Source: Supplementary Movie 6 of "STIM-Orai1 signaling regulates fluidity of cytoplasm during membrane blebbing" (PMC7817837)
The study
The authors film human colorectal carcinoma cells (DLD1) whose plasma membrane forms blebs, round protrusions that expand and then retract. They study how the cytoplasm, calcium, the endoplasmic reticulum (ER) and the actin cortex behave during this cycle.

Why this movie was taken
It follows a marker of contact sites between the ER and the plasma membrane together with actin in live blebs. The DLD1 cells express GFP-tagged E-Syt1 (green, the contact-site marker) and Lifeact-RFP (red, filamentous actin). No drug treatment is stated. It is a single two-colour fluorescence view, close up on part of a cell edge. According to the legend, arrowheads mark ER-plasma membrane contact sites; none are visible in the first and last frames. The printed clock runs from 0000 to 02:06, presumably min:s, over 46 frames (about 2.8 s per frame), whereas the legend says one frame every 2 s, so the exact interval is uncertain. Scale bar 2 µm.

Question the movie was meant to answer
Where are E-Syt1 and filamentous actin relative to each other and to the bleb edge, and does this change over the bleb cycle?

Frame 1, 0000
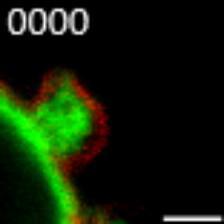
A bleb forms where the plasma membrane peels off, or loses, its actin cortex. Pressure generated by actomyosin contraction pushes cytoplasm in, a new cortex then assembles beneath the bare membrane, and myosin pulls the bleb back. Lifeact-RFP reports that cortex. E-Syt1 is anchored in the ER membrane and, in other cells, its C2 domains bridge to PI(4,5)P2 in the plasma membrane when cytosolic calcium rises. E-Syt1 therefore marks a contact only where it reaches the cell edge; elsewhere it simply shows ER. The movie asks whether ER enters the bleb, when it touches the membrane, and whether actin is there at the same time. Without a membrane marker, an actin-free edge would be hard to see.

This bleb, roughly 2.5 µm across, already has an F-actin rim around most of its border, so it is probably past fast expansion and stalled or beginning to retract; one frame cannot give the direction. E-Syt1-bearing ER fills much of its interior but stops about half a micrometre short of the actin on the outer side, so no contact is evident there, as the legend says. A small bump at the apex holds weaker actin and E-Syt1, perhaps a new bulge or a fold. In the cell body, E-Syt1 forms a dense band just beneath the cortex, around a dark region that is probably the nucleus.

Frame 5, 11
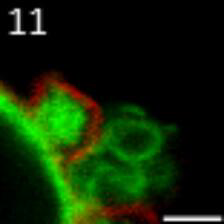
A new bleb bursts out beside the old one in under about 6 s and carries ER with it. The flank between the old bleb and a neighbouring protrusion is empty at clock 02, holds faint E-Syt1 at 05, and by 08 E-Syt1-bearing membranes reach about 3 µm from the cell body. Almost no Lifeact surrounds them, as expected if the membrane has separated from its cortex and cytoplasmic flow is sweeping ER in, though a bleb rolling into focus could add to the sudden appearance.

The ER forms loops, including a ring almost 2 µm wide. Short E-Syt1 arcs lie outside it, perhaps the first contacts with the unseen plasma membrane; the ring itself may be ER curled around cytoplasm or a secondary bulge.

The old bleb draws in by a few tenths of a micrometre as its actin rim sharpens and its ER compacts, supporting early, slow retraction. Actin also strengthens around the neighbouring protrusion.

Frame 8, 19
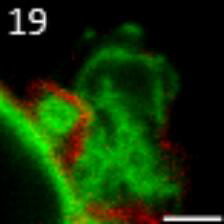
The new bleb is still expanding, and it carries an ER-enclosed pocket outward as it grows. The ER ring rounds up and moves ahead of the rest by 14; by 16 a larger E-Syt1 arc caps a nearly ER-free space in its place. E-Syt1 patches and dim, diffuse Lifeact lie beyond this arc by 16-19, so the arc is probably ER inside the bleb rather than its border, and the bleb's front is about 5 µm from the cell body by 19. Pressure-driven flow probably fills the distal part with cytosol first, and the ER network follows: a broad E-Syt1 strand now reaches in from the base.

The arc and the patches beyond it are almost free of concentrated Lifeact, so E-Syt1 reaches the distal region ahead of a detectable cortex. The patches are better contact candidates, because they lie outside the arc and closer to the likely plasma membrane.

Sparse Lifeact builds along the outer flank of the bleb's older part, probably early cortex reassembly while the tip still grows. The old bleb keeps retracting, its ER core shrinking and its actin rim flattening toward its neighbour.

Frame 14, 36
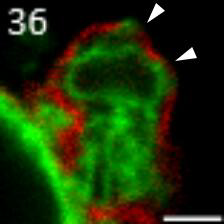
The new bleb stops expanding and rebuilds its cortex while E-Syt1 still touches its edge. Its tip hardly moves after 19. Scattered Lifeact appears along the distal edge at 22, joins into a partial rim by 25–28 and thickens through 36, probably through actin nucleation beneath the bare membrane.

This rim now outlines the probable plasma membrane. The E-Syt1 patch at the apex lies level with it, and a second site sits on the shoulder; Lifeact is weak or missing at both marked contacts. Contacts may delay local actin assembly, or the cortex may simply not have filled these spots yet.

The large E-Syt1 arc closes into a flattened ring by 25, well inside the new rim at the apex. By 28–36 diffuse Lifeact is about as strong in its ER-poor pocket as in the ER-rich neck, so the pocket probably holds cytosol, although out-of-focus signal could mask an organelle.

The old bleb retracts further, its ER squeezed into a dim wedge as its actin folds inward. Beyond it, faint E-Syt1 appears from 33 with almost no Lifeact, perhaps another protrusion starting or entering focus.

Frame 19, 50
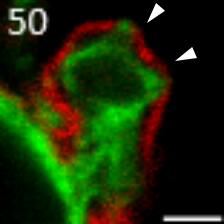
The new bleb is starting to retract, from its side before its tip. The outer flank moves inward by about 0.5 µm, narrowing the neck, while the apex stays almost still. Lifeact has meanwhile filled in to an almost continuous, sharper rim, so the cortex is now probably coherent enough for myosin to tension it; myosin itself is not labelled.

The contacts persist as this cortex matures. The apical E-Syt1 patch still occupies a break in the actin. At the shoulder, ER is drawn into a point reaching the edge, where only thin Lifeact now lies outside it. The membrane between the two sites flattens and dents inward, leaving the contacts at corners. ER tethering or locally weak cortical tension could explain that shape.

The ER-poor pocket becomes smaller and more angular, while ER condenses beneath it but remains separated from the flank's cortex. The old bleb's ER wedge keeps dimming inside its folded actin.

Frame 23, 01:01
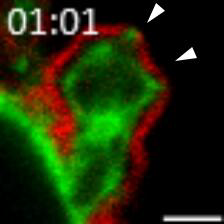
The new bleb is retracting in earnest, probably because myosin is tensioning its completed cortex. The basal part of its outer flank keeps moving inward, by up to about 0.5 µm, while its Lifeact rim sharpens and extends toward the cell body. From about 56 the apex also begins to withdraw, by only 0.2–0.3 µm so far.

Both contacts persist through this early retraction. The apical E-Syt1 patch moves inward with the membrane, but the break in actin around it narrows. At the shoulder, ER still tapers to the edge beneath thin Lifeact. The flank below becomes concave while this corner barely moves, which fits locally weak tension or ER resisting deformation but proves neither.

Retraction rearranges rather than clears the ER: E-Syt1 condenses into a bright mass in the neck, leaving an ER-poor space at the base. The distal pocket, briefly rounder at 53–56, becomes diamond-shaped and less clear. The old bleb's actin fold closes into a solid mass, with its ER wedge almost gone. Beyond it, the protrusion first seen as faint E-Syt1 brightens and gains Lifeact between 53 and 01:01, as if it too is building a cortex, or moving into focus.

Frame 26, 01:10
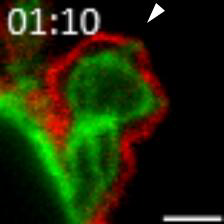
The bleb's ER contacts weaken while the cortex keeps retracting, but neither has clearly let go. At the shoulder, the ER reaches a sharp point at 01:04. From 01:07 its bright part rounds slightly, ending about 0.35 µm behind the edge instead of 0.25 µm, and that arrowhead is gone, yet faint E-Syt1 still spans the gap to the corner at 01:10. The apical contact weakens too: its compact patch becomes the tip of a tapering ER strand by 01:07, then dims to about half, while an E-Syt1-poor gap opens between the neighbouring ER and actin. Lifeact strengthens at both sites. Falling calcium could release E-Syt1's membrane-binding domains, or the thickening cortex could push the ER away; neither is tested here.

The shoulder corner stays sharp with this reduced ER link. The cortex itself may hold that shape, but the remaining E-Syt1 means tethering cannot be excluded. The apex has moved in by a further 0.3–0.4 µm, and the flank below the shoulder folds into a sharp notch, tightening the neck. Beneath the notch, the bright ER mass flattens into a crossband, with strands running to the base.

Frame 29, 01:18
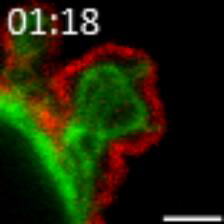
The cortex closes around both weakening ER-plasma membrane contacts as retraction speeds up. Dim E-Syt1 still reaches the apical corner at 01:15, but Lifeact there, weaker at 01:12, now matches the rest of the rim. By 01:18 a continuous actin rim passes outside, the E-Syt1 strand overlaps only its inner part, and the arrowhead is gone. Actin may have filled the membrane space as the tether let go, or displaced the ER itself; the order is too close to separate. At the shoulder the bright ER pulls back to about 0.7 µm from the edge by 01:15, leaving a faint strand that still points at the corner, now inside stronger actin.

The corners travel about 0.8–1.0 µm in 8 s, faster than before, and the bleb head tilts toward its base. Its Lifeact rim broadens, probably because the cortex compacts as its area shrinks, though a tilted edge would also look thicker.

The ER narrows at the base more than the cortex does, opening a gap along the flank. The crossband breaks down to a bright patch beside the old bleb, and E-Syt1 signal spreads into the distal pocket, leaving a small dark remnant.

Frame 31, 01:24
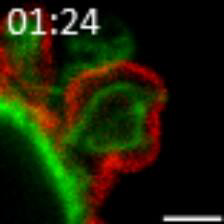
A fresh bleb appears to burst out in the cleft between the retracting bleb and the neighbouring protrusion that came into view beyond the old bleb's remnant, itself now E-Syt1-filled and actin-rimmed. The cleft is dark at 01:21; by 01:24 faint E-Syt1 loops extend about 1.5 µm beyond the retracting bleb's actin, with no Lifeact around their outer border. Cytoplasm and ER have probably poured into cortex-free membrane, as at clock 05–08. The membrane may have peeled from the retracting bleb's own cortex, or the new bleb may start in the cleft and overlap it.

The retracting bleb swings about 1 µm along the cell surface, away from the cleft. Its shoulder comes closer to the cell body while the apical corner mostly slides sideways. This began before the new bleb was visible, so uneven cortical contraction is likelier than pushing alone.

At 01:21–01:24 E-Syt1 again meets the apical edge, overlapping slightly weaker Lifeact, so this contact has persisted or briefly re-formed. The rest of the ER thins into a hollow ring on a narrow stalk, perhaps partly because tilting changes the optical section.

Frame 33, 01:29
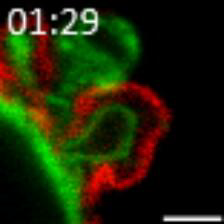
The fresh bleb fills with ER while its border still lacks a detectable cortex. Its front gains only about 0.2 µm, so fast expansion is probably already slowing, but E-Syt1 brightens throughout, through ER inflow or movement into focus; the neighbouring protrusion brightens at the same moment, so focus may contribute. By 01:27 an E-Syt1 arc lines the smooth, Lifeact-free distal border, outside an ER-poor pocket. It is a contact candidate, though the previous bleb's similar arc proved to lie inside the membrane.

The retracting bleb continues to swing away, by about 0.8 µm, and the fresh bleb's ER fills the space it leaves, overlapping its actin rim. Pushing may now contribute, as the notch on the far side folds more sharply.

Inside the retracting bleb, the ER withdraws ahead of the cortex. Its apical link fades to a trace at the corner by 01:27, and by 01:29 the shrunken ring lies about 1 µm inside a continuous rim, so this contact has now clearly been lost.

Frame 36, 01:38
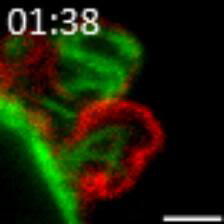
The fresh bleb stops expanding and starts rebuilding its cortex about 10 s after it appeared, much as the earlier bleb did. Its front barely advances after 01:29. Traces of Lifeact appear on its border at 01:32, line more of it by 01:35 and form a thin, patchy rim along the top, the outer flank and the base by 01:38. At the distal corner the E-Syt1 arc still reaches the edge, where Lifeact is weakest. The nascent rim lies level with the arc, so it is a stronger contact candidate than the earlier bleb's arc, which proved internal. Its ER sharpens into strands around ER-poor spaces.

The retracting bleb's ER ring narrows, dims and loses its clear outline, probably as ER drains toward the cell body, though it could be leaving focus. It stays well inside a continuous cortex, with no contact evident. That cortex shifts a further 0.5 µm away from the fresh bleb and buckles: the far-side notch compacts into a clump and the outer flank folds inward, as expected if contraction shrinks the surface unevenly.

The neighbouring protrusion empties in the same way: most of its E-Syt1 signal disappears while its Lifeact hardly weakens.

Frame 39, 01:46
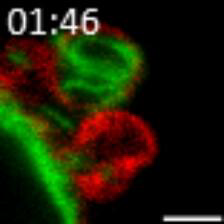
The retracting bleb loses most of its ER while its actin shell is still large. Its E-Syt1 ring shrinks toward the base by 01:41, and by 01:46 only traces remain in the neck and between two actin clumps. The ER withdraws by over 1 µm while the outer cortex moves in by only about 0.3 µm, so wall-by-wall squeezing cannot explain it. Cytosol flowing back to the cell body or ER recoil probably helps, though tilt out of focus may exaggerate the loss. Lifeact thickens and hazes inward as the far-side fold deepens, consistent with cortex crowding into less surface.

The fresh bleb stays at full size, becomes rounder and extends its thin Lifeact rim around most of its border by 01:43. Its E-Syt1 arc closes into a ring, mostly inside the rim along the top, as in the earlier bleb. At the distal corner E-Syt1 still meets the edge, now overlapping faint Lifeact, so contact and early cortex probably coexist there.

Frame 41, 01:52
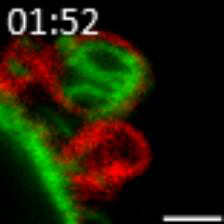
The fresh bleb is consolidating its cortex at nearly constant size. Its Lifeact rim sharpens along the top and the base. The whole bleb shifts about 0.3 µm, but the neighbouring protrusion and adjacent cell-body ER shift similarly, so this is mostly local movement of the cell rather than renewed expansion. E-Syt1 concentrates along the distal flank while the ER-poor pocket shrinks a little. At the distal corner, faint E-Syt1 still reaches through or past weak Lifeact, so contact probably outlasts early actin assembly. A second E-Syt1 patch, near the neighbouring protrusion, sits where the rim is interrupted and is another contact candidate.

The retracting bleb, now almost an empty actin shell, keeps contracting: its distal edge draws in by about 0.2 µm, Lifeact haze fills more of its interior, and E-Syt1 persists only as traces near the neck and among the clumps.

Beyond this bleb, by 01:52, faint E-Syt1 without Lifeact projects about 1 µm from the cell body, possibly another bleb starting or one entering focus.

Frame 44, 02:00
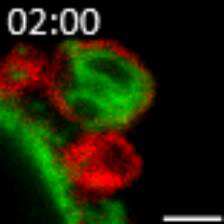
A third bleb is expanding beyond the retracting one, so the faint projection at 01:52 was probably its start. E-Syt1-bearing ER advances from about 1 to 1.7 µm beyond the cell body by 01:57, then the front hardly moves. No Lifeact lines it, again consistent with pressure carrying ER into membrane without cortex, although its base is out of view.

The emptied bleb keeps contracting: its distal edge draws in by about 0.3 µm, its cavity shrinks, and folded actin fuses into two dense masses. This cortex shortens with almost no ER detectable inside, so retraction at this stage probably does not need ER contacts.

The middle bleb stays near full size but becomes more angular, perhaps an early sign of cortical tension. Its ER condenses distally, opening a gap along the wall facing the neighbouring protrusion. At the distal corner, Lifeact remains weaker than along the top and still overlaps the E-Syt1 edge, so that candidate contact persists. The patch beside the neighbouring protrusion persists at a break in the rim, and E-Syt1 also reaches the weakly actin-lined edge facing the retracting bleb.

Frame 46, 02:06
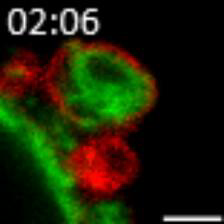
The middle bleb's cortex keeps strengthening, but its ER has not clearly left the plasma membrane. By 02:06 Lifeact at the distal corner is nearly as strong as along the rest of the free edge; it still overlaps the E-Syt1 edge within about 0.1 µm, too close to show a gap. Along the top the rim lies slightly outside the ER. Lifeact also overlaps the dimmer patch beside the neighbouring protrusion, and E-Syt1 reaches a weakly actin-lined spot at the base. The legend marks no contact here, so proximity alone is ambiguous. The bleb reshapes slightly without clear retraction.

The emptied bleb keeps shrinking by a few tenths of a micrometre, pulling its border away from the middle bleb while actin compacts. The neighbouring protrusion also shrinks. The third bleb gains only about 0.2 µm, with faint Lifeact along its outer side, perhaps early cortex.

Across the movie, ER repeatedly enters before detectable cortex and touches probable membrane where actin is sparse; in the bleb followed furthest, it then lies inside the maturing rim. This order fits cortex displacing contacts, but falling calcium could release them too; causality remains untested here.

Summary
Blebs grow where pressure pushes cytoplasm into membrane lacking a detectable actin cortex; in other cells too, expanding blebs start without F-actin and rebuild a contractile cortex before retracting [PMC4110400]. Here the ER travels with this cycle. At 0000 an older bleb already has an actin rim separate from its ER, and it then shrinks into folded actin. A new bleb bursts out at 05–08, carrying E-Syt1-bearing ER into a nearly Lifeact-free space. It stops growing around 19, and Lifeact fills in its border from 22 to 50 while E-Syt1 reaches the edge at two sites. Retraction begins around 42–50, probably through myosin, which is unlabelled. The shoulder contact weakens from 01:07 and its bright ER pulls back by 01:15, leaving a faint strand; the apical one weakens by 01:18, meets the edge again at 01:21–01:24 and is gone by 01:29. The ER then leaves almost completely by 01:46, while the actin shell continues contracting to 02:06. A middle bleb appears at 01:24 and has an almost complete cortex by 01:46; a third, starting around 01:52, is still young. A further protrusion, partly out of view, shows E-Syt1 from 33, gains Lifeact from 53, empties of ER between 01:29 and 01:41, and shrinks.

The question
Largely answered for one bleb. E-Syt1 and F-actin do change places relative to the edge. During expansion, ER extends outward with little or no detectable actin (05–19, 01:24–01:29). While the cortex assembles, E-Syt1 patches lie level with the edge, mainly at gaps or thin stretches of Lifeact (22–50); the authors' arrowheads run from 28 to 01:15. During retraction, a continuous actin rim lies outside the ER, clearest at 01:29–01:46. The switch is not abrupt: contacts persist into early retraction, and in the middle bleb E-Syt1 still overlaps the actin at its distal corner at 02:06. Without a membrane marker, the edge is inferred during expansion, and light microscopy cannot prove contact. A companion movie with a membrane marker shows the same order: the ER lies near the marked membrane from 15 to 40 s, then sits inside it. In another, latrunculin B removes the actin rims, and E-Syt1 reaches actin-free edges for minutes. That supports actin limiting contacts, but falling calcium, not measured here, could also release them.

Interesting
The ER leaves the retracting bleb before its actin shell collapses (01:29–01:46). The neighbouring protrusion repeats this, and in the companion movie with a membrane marker the bleb also empties of ER before its membrane flattens. ER recoil or cytosol backflow could drain it through the neck. I am confident of the order, less of its extent, because tilt may hide ER. Fast volumetric imaging with a luminal ER marker and a cytosolic dye, with or without myosin inhibition, would separate these causes.

ER encircles an E-Syt1-poor pocket in two successive blebs (25–01:01, 01:29–02:06). In the first, diffuse Lifeact is as strong in the pocket as in ER-rich cytoplasm but almost absent from the probable nucleus, so cytosol is likelier than an organelle; out-of-focus signal leaves some doubt. Organelle markers or correlative electron microscopy would settle it.

The middle and third blebs appear beside the retracting one. Its contraction might raise local pressure, or the adjacent cortex might be weak. This is tentative, from two events; mapping many bleb sites against chance, and locally ablating or activating contractility in one bleb, would test it.

